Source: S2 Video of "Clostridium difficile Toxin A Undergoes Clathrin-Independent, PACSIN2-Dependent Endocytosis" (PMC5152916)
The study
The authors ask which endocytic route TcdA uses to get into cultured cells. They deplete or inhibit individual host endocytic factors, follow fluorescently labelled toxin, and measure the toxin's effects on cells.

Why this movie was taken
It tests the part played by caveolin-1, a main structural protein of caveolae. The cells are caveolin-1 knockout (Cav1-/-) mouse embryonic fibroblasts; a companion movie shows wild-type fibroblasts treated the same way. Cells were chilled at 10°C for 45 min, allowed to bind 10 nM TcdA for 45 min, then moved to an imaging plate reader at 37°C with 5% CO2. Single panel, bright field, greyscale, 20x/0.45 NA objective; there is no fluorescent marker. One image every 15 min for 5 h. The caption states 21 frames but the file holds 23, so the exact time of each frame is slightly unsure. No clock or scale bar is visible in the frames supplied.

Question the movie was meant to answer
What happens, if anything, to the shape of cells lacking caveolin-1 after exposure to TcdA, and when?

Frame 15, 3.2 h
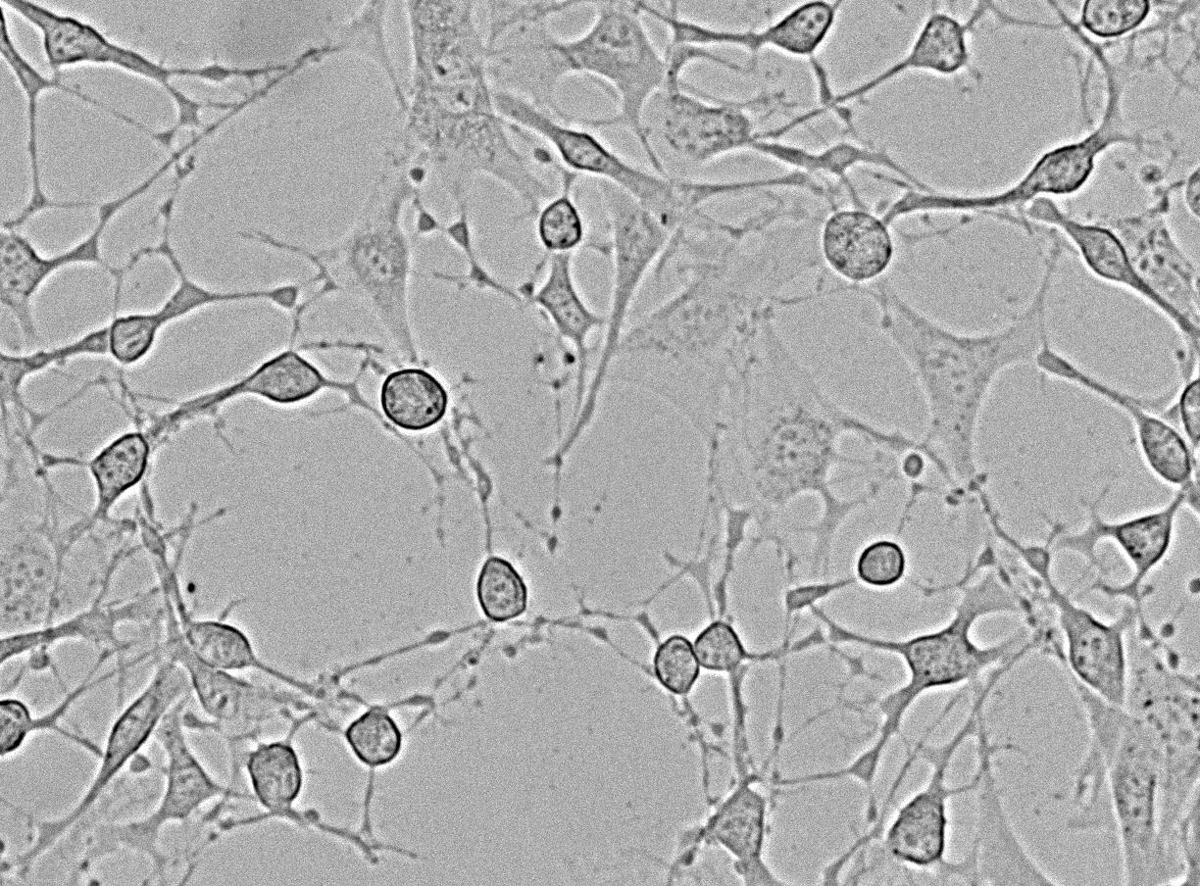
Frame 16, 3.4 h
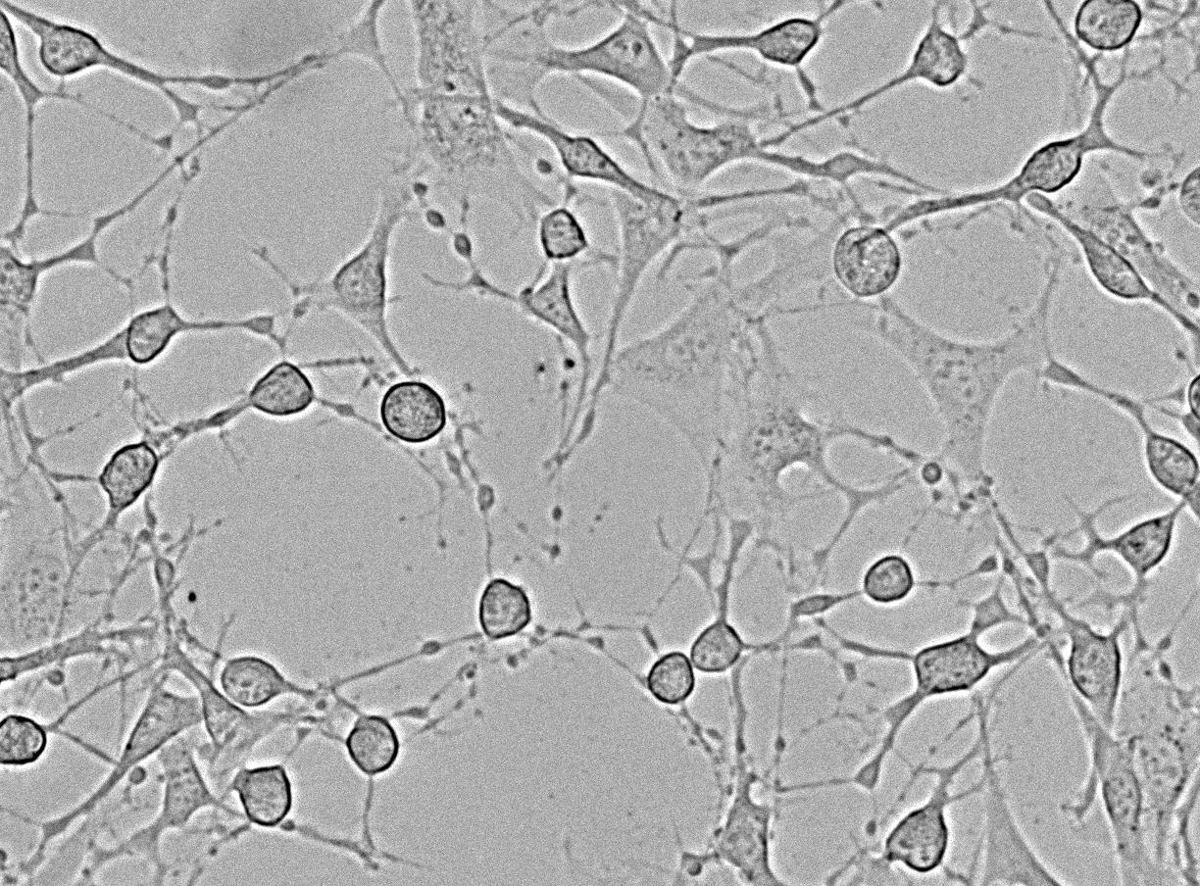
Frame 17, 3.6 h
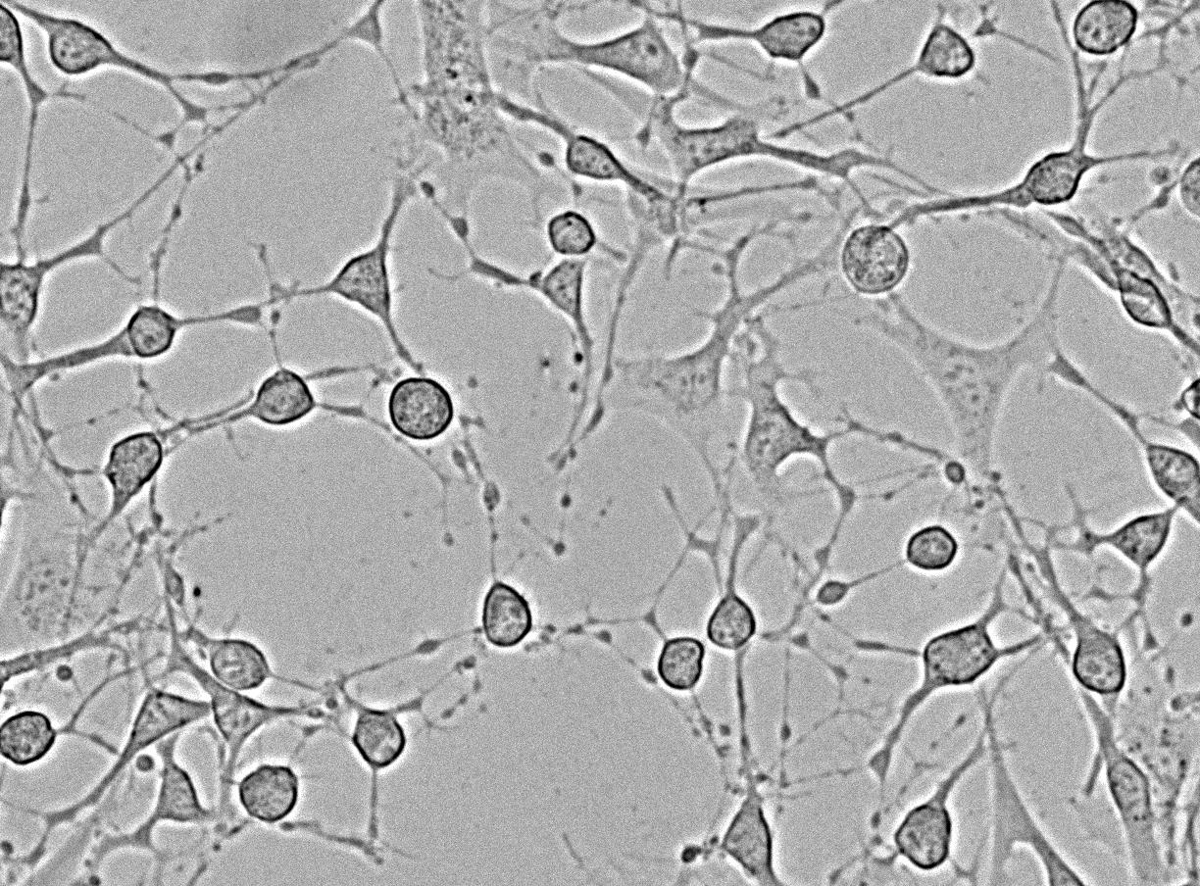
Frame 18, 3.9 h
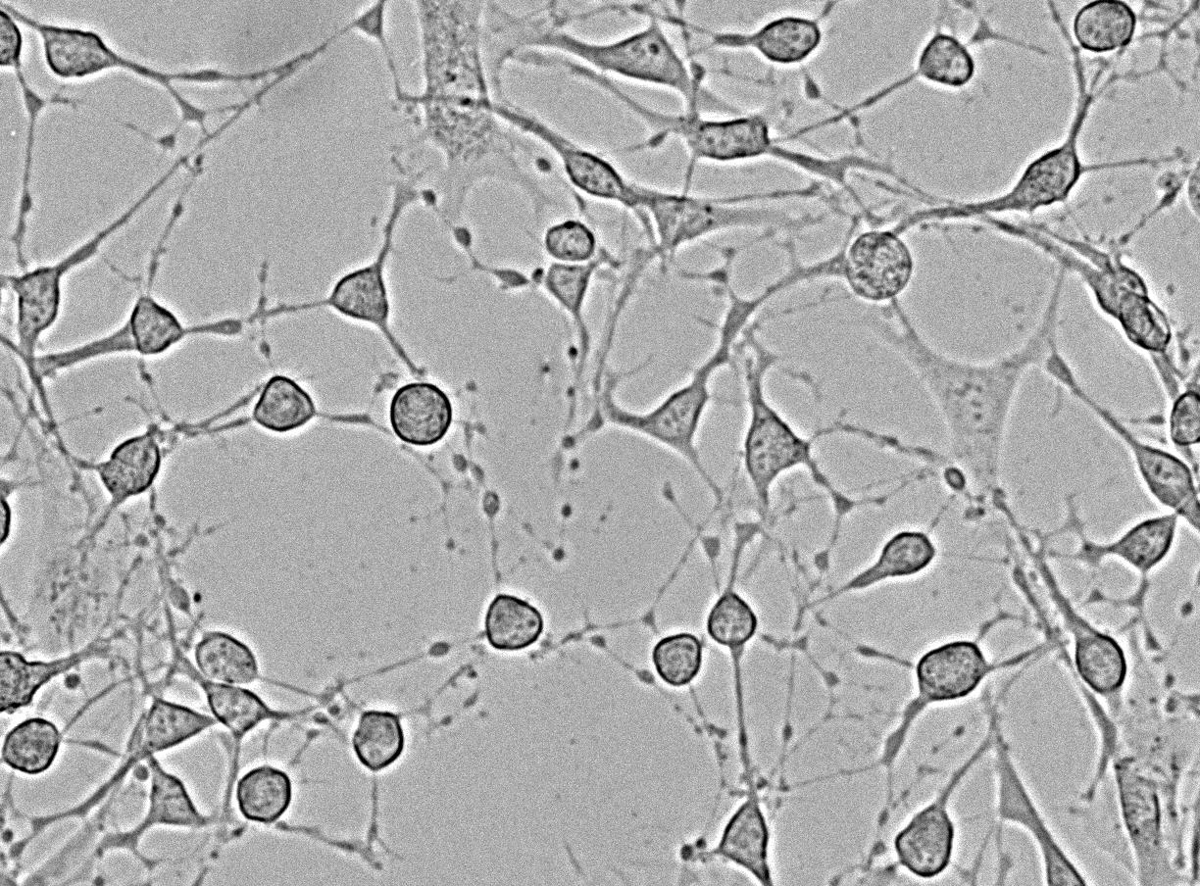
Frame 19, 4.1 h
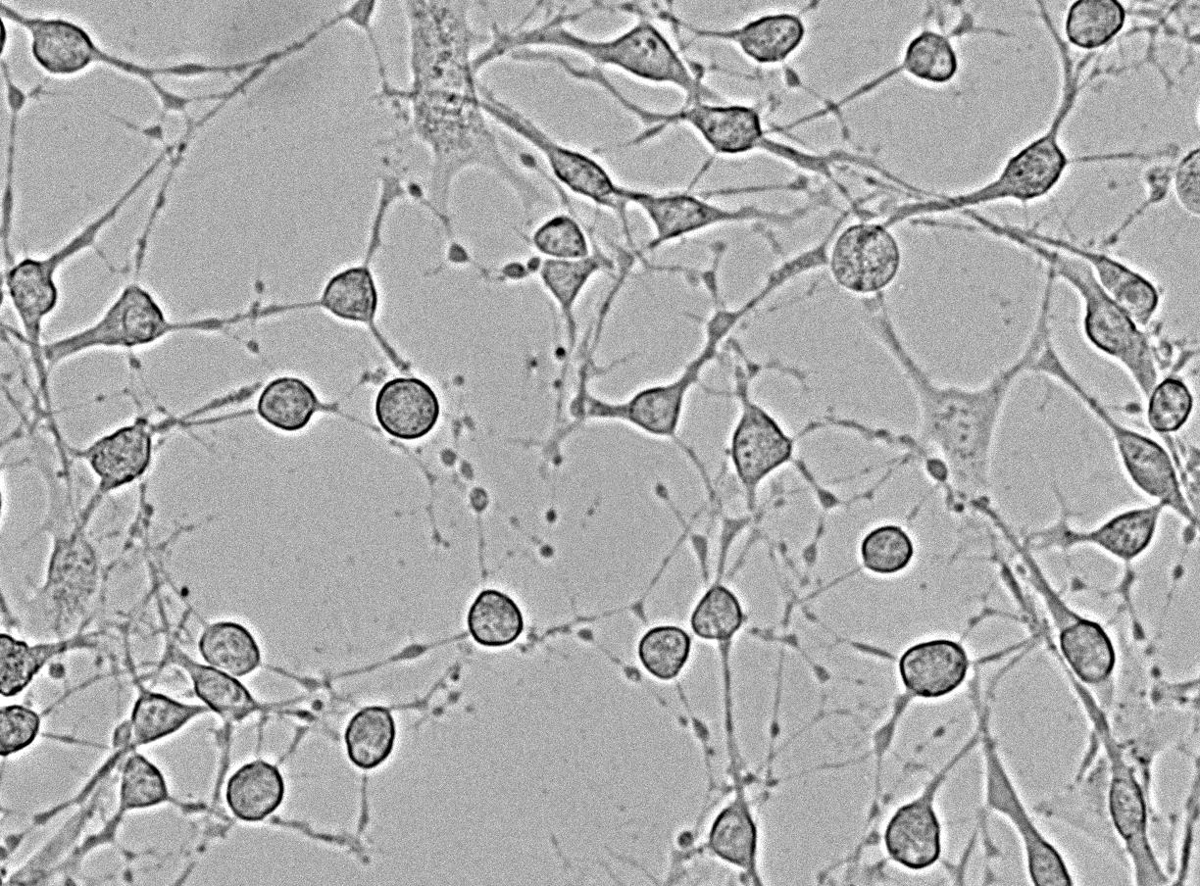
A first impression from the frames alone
Smooth round openings appear in or at the margins of thin sheets just before collapse, resembling dewetting macroapertures. Seen: at 3.2-3.4 h the flat cell right of centre has rounded openings along its lower margin, bordered by curved arms, and the cell below encloses a smooth loop-shaped hole. Within one or two frames the rim is lost and a thick, concave body remains. Tiny clear holes are also visible in or beside flat cells at 2.7-3.0 h. Established: in endothelial cells, Rho inactivation by other bacterial toxins opens transcellular macroapertures that widen like dewetting holes, and caveolin-1 loss has been reported to favour them. Inference: Cav1-null fibroblasts may fail partly by hole nucleation and growth rather than only by edge retraction, and loss of caveolin-1 could ease it. Openings between two arms or between neighbouring cells are the main alternative.

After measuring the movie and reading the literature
Some toxin-treated cells may open from within
As C. difficile toxin A makes fibroblasts lacking caveolin-1 round up, clear round openings appear in or at the edge of their thin sheets; in two of eight openings checked closely the opening seems to start inside unbroken sheet and then widen, so cells may open from within as well as shrink from the edge.

First, what could not be tested: there is no membrane marker, no untreated field, one field per genotype, 13-15 min between frames, no blind count, and no null from the same late frames.

Fibroblasts poisoned with TcdA retract and round up, leaving branching strands. This is usually pictured as the outer edge drawing in. The first reader saw round openings in the sheets of Cav1-/- cells and asked whether cells also open from inside.

The openings are there. After removing stage jitter I fitted closed rims to eight knockout openings picked by eye, and to 120 random early sites. Three of eight (B, D, A1) had no closed rim, then a rim above both 95% limits, then enlarged. For two (B, D) the sheet beforehand shows no cell boundary. D is clearest: 163, 497, 945, 1252 px in frames 12-15. B goes from 519 to 1514 px in one interval, then stays. In the upper-left cell several round openings share a sheet in frame 11, and a band between two gaps thins to a beaded strand, but by eye only.

Against this: five of eight failed; A1 may be marginal; D's fit falls to 771 px in frame 16; the null is lenient, because sites were picked and early frames have lower contrast. Many clear areas are bays or gaps between cells, and an automatic detector cannot separate them. I put about 65% on B and D being openings within one cell. Cause and force are untested; dewetting and tearing between adhesions cannot be told apart. Openings begin near 1.6-2.5 h, earlier than stated, and B stays closed through frame 17.

The caveolin part is not supported. None of three fitted wild-type sites passed; the best candidate may be a bay from the edge. But wild-type cells are narrower and more overlapped from the start, so this is not evidence for a Cav1 effect.

The paper reports only that Cav1 is not needed for rounding: S9C-D show these fields at 0 and 5 h and percent rounded; S10 and Fig 5 show rounding after siRNA. Openings are not mentioned in the passages found.

The nearest work I opened is in endothelium: Rho-inhibiting toxins open macroapertures that Cav1 depletion makes more frequent and wider (PMC10959525; model in PMC5490010). What is left as new is a possible fibroblast case under a glucosylating toxin. The original macroaperture paper could not be opened, and searches cover titles and abstracts only. Membrane dye and LifeAct every 5-10 s, with matched spreading and Cav1 rescue, would settle it.

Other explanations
(1) Gaps between two cells, or bays between arms of one margin, that look closed. For: most detector hits are of this type; the small upper-left openings lie near the edge from frame 8; A1 may be marginal; the wild-type ring in frames 7-11 persists without growth. Against: no boundary is visible beforehand at B and D. About 30% as the explanation of all cases; certain for many.
(2) Contractile tearing between persistent adhesions. For: arcs end on strands that stay attached. Compatible with holes and not separable from dewetting here; about 40% as the force.
(3) Vacuoles or blisters. Against: interiors match bare background and the openings become gaps between strands. About 5%.
(4) Image artefact (halo, focus, jitter). For: the bright halo strengthens with contrast in late frames. Against: the same opening is followed over 3-4 registered frames. Under 3%.
(5) A Cav1-specific effect. For: no wild-type case passes the test (0 of 3) against 3 of 8. Against: eye-picked sites, one field each, narrower and more overlapped wild-type cells from the start, and detector counts that rise in both.

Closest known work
Nearest, opened: PMC10959525. Cav1 or cavin-1 knockdown in human endothelial cells treated with Rho-inhibiting ExoC3 gives more macroapertures (37.6% of siCAV1 cells with at least one against 28.8% of controls), and Cav1 knockdown makes them 5.4-fold wider and twofold faster opening. Same: Rho inactivation by a bacterial toxin, Cav1 loss, round holes in thin sheet. Differs: endothelium, ADP-ribosylating toxin, holes that reseal, cells that stay spread.
Opened: PMC5490010: dewetting model and actomyosin cable at the hole rim; maximum radius about 10 um, then resealing.
Opened: PMC3564072: TcdB in HeLa and NIH3T3 fibroblasts, F-actin loss and rounding; keyword search for 'hole' and 'arboriz' gave no passage about openings.
Not opened: PMC2063895 (Boyer 2006, original macroaperture report), unavailable. PMC4771349, abstract opening only, names the canonical arborizing effect.
Left as new: similar-looking openings in a fibroblast under a Rho-glucosylating toxin, in 2-3 of 8 fitted sites of one movie, and strands that may be septa between openings (one cell, by eye). No direct report was found, but searches cover titles and abstracts only.

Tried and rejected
A radial ring detector returned roughly 640-970 hits per frame in both movies and did not discriminate; a first version gave no output. A detector of newly closed flat areas (threshold 9) gave, for frames 2-6 / 7-16 / 17-23, 3/65/144 in the knockout and 16/40/62 in wild type; at threshold 6, 25/178/258 and 41/75/110. Wild type is higher before retraction and both rise later; thumbnails are mostly gaps between cells or strands, so this is not a hole count and supports no genotype claim. A wild-type ring (frames 7-11) looked like a hole but kept its size (1053-1245 px). A second wild-type site (near x 1048, y 182) had a 10th-percentile step of 3.1-8.9 throughout, no closed rim. In my first draft I called the wild-type sheet near x 1108 intact in frame 16; the fit (29.9/13.1) goes against that, so it is now only a candidate. A bright ring near x 20, y 335 in wild type surrounds a dark body and was not counted.

